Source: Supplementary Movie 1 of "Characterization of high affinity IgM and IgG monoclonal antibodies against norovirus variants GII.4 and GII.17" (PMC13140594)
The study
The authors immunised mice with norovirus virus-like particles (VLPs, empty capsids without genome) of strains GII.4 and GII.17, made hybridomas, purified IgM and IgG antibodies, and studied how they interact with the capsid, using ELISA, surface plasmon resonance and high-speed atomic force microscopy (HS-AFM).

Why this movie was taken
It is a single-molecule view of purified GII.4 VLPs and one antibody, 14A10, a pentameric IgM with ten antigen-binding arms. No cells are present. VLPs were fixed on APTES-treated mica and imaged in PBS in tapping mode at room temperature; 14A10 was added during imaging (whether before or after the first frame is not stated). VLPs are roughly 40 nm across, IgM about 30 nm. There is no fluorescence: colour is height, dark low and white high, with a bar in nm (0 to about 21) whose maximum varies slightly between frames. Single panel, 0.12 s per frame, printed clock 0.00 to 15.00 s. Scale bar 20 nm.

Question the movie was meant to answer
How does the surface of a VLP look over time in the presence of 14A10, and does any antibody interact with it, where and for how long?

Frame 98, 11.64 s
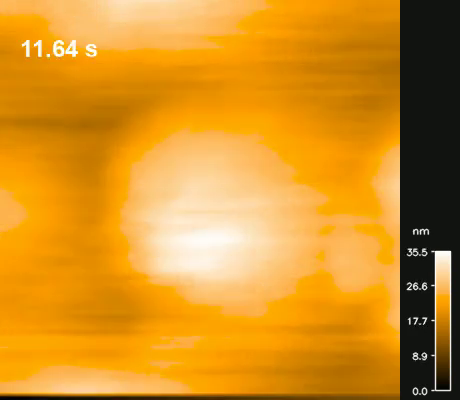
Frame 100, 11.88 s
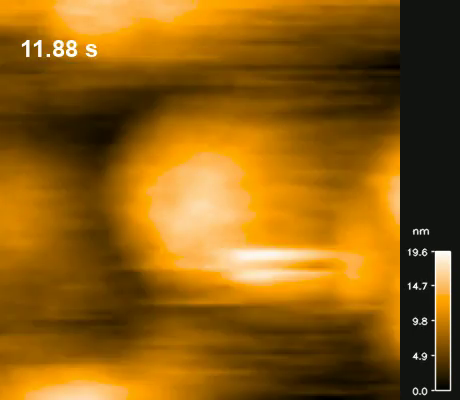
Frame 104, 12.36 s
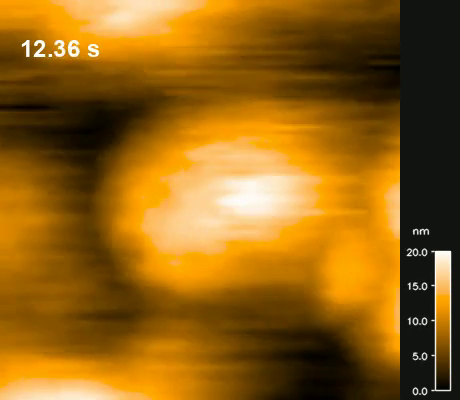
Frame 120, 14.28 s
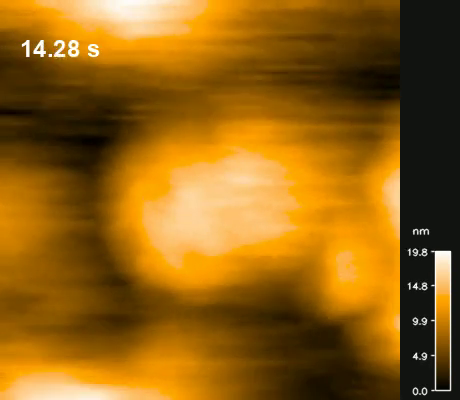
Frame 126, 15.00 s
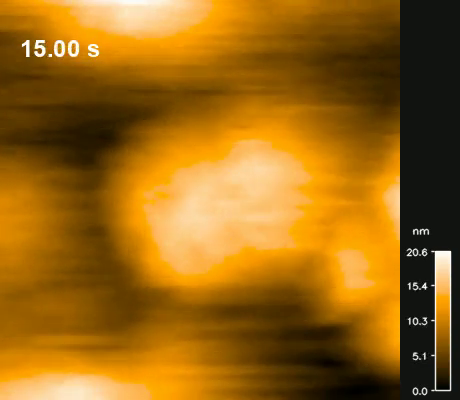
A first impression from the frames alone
The molecule switches from roaming to a nearly stationary, lower state. Frames: after moving to the upper shoulder by 12.12 s, the added material stays there to the end and sinks by about 13.20 s without leaving, whereas earlier it jumped 10-20 nm between flank and crown. Inference: this may be a second binding mode, with more IgM arms drawn down onto P-domain spikes or the molecule wedged in the groove between capsids. A sequence of roaming followed by locking would be a direct single-molecule picture of avidity maturing over seconds. Partial loss of the molecule, a second molecule or local capsid deformation could also look like this.

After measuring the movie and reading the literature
Antibody settles on capsid shoulder and shrinks
In the last 3 s a lump taken to be the antibody sits on one shoulder of the capsid and, in one event, loses about 70% of its visible volume before partly recovering, but it had already stayed put for 5.5 s elsewhere and then gone, so this is not a clear case of roaming followed by locking.

A norovirus capsid is a dome of closely packed spikes, which a ten-armed IgM could hold by few or many arms. The first reader proposed that the antibody roams, then locks on the upper shoulder as more arms bind. The decisive controls (no antibody, Fab, isolated capsids, a longer film) do not exist here: this is one event, one capsid, one movie, and Movie 2 is the same recording.

Part of the observation is real. With colours turned back into nanometres and the bare capsid subtracted, material sits on the east to north-east shoulder in all 25 frames from 12.12 s, and its height falls from about 8 to 4 nm, then recovers to about 5 nm.

The roaming-then-locking order fails. There are two near-stationary stays, not one: frames 30-75 on the south-east flank and 102-126 on the shoulder. The first ended in a bare or nearly bare capsid, so the second molecule may be different. Whether the second stay is tighter depends on the measure. A fixed-threshold centroid says no (Rg 2.05 against 1.89 nm) and the authors' hand-like marker says looser. A half-maximum centroid says tighter: none of 22 earlier windows, all overlapping, matched it. Extra steadiness is therefore possible but modest and unreplicated.

The sinking does not look like simple compaction. Shoulder volume falls from 2998 to 880 nm3 between frames 102 and 113, then recovers to about 1400. The crown side empties; the shoulder and groove side keep half to two thirds of their height. The crown-side edge retreats about 7 nm while the outer edge moves about 1 nm, which speaks against plain outward sliding. Tilting or withdrawal down the flank, partly out of the tip's view, remains my best guess at 40%; partial loss or another molecule 28%; more arms bound 17%; artefact 10%; capsid deformation 5%. Artefact is not dismissed: three of seven reference regions change with the shoulder, though with mixed signs.

The paper reports continuous movement, averaged confined diffusion and multivalent tethering, not this late state; I read Figures 1 and 2 and the supplement. Its caption says the film ends in dissociation, but material is still present in the last frame.

Antibodies passing from mobile to held within seconds are already known from HS-AFM of IgG (PMC7305102). What is left as new is at most one low shoulder pose on a capsid. What is seen is position, height and volume; identity and cause are untested. Interest is low.

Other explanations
1. Partial loss, or a different or incomplete molecule (28%). For: net volume falls about 70% over about 1.3 s and ends near half its start, the first reader's own refuting result; retreat is one-sided; bare frames earlier allow another molecule; the HS-AFM tip can break very tight bonds (PMC7496922). Against: recovery without a visible arrival.
2. Avidity maturation, more arms drawn down (17%). For: lower height; tighter by half-maximum centroid (0 of 22 and 0 of 31 early windows as tight); slightly lower jitter. Against: volume not kept; no tightening by fixed threshold or authors' marker; an earlier near-stationary stay was tall and ended in release. A smaller, lower lump may itself look tighter. Arms not resolved.
3. Tip, feedback or display artefact (10%). For: top particle rises 15.2 to 17.1 nm as the shoulder falls, and NW crown drops 0.6 nm; frames 98-99 carry a bad bottom edge that inflates the colour scale. Against: 4 of 7 reference regions show no correlation and the signs are mixed, so no common scale factor; the top particle is cut by the frame edge and fluctuated before; two height zeros agree; bare volume is near zero.
4. Local capsid deformation or neighbour movement (5%). For: the rise fills the gap beside the neighbour. Against: SE material vanishes as the shoulder rises, and the shoulder was raised and cleared before (6-10, then 12-21).

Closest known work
NEAREST OPENED: PMC7305102. HS-AFM of single IgGs on DNA-origami epitopes: wandering, then monovalent, then bivalent, with mean intervals of about 1 to 85 s. Same: one antibody going from mobile to firmly held in seconds, read as avidity. Differs: IgG, defined flat sites, repeated events. Left as new here: at most one low, shoulder pose of an IgM on a curved capsid, with partial volume recovery.
PMC13140594 (source, opened): lateral movement and confinement reported; separate stays and the late low state not.
PMC9588798 (opened): IgM Fab arms pivot in and out of plane, so its shape could change; static cryo-EM.
PMC7496922 (opened): HS-AFM tip disrupts strong binding; supports a rival.
PMC6981440 (opened): HS-AFM of IgG on ganglioside membranes, forming rings; different mechanism.
Preiner 2014, "IgGs are made for walking on bacterial and viral surfaces": seen only as a citation in PMC7305102; not returned by searches, not read.

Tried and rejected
"Late stay is no steadier" as a firm claim: withdrawn, because the half-maximum centroid is tighter late. Rigid outward sliding: came out against, since the outer edge barely moves. "Neighbours show no change": withdrawn, since 3 of 7 reference regions correlate with the shoulder. Authors' marker: round, repeated positions, cross-check only. Volume above 2 nm: exaggerates loss. Exponential fit (tau 0.60 +/- 0.14 s): thresholded and ignores recovery. Colour-scale jump in 98-99 as the cause: not supported. Hidden Markov fit: not run; one track with bare gaps holds two stays, too few to estimate states.

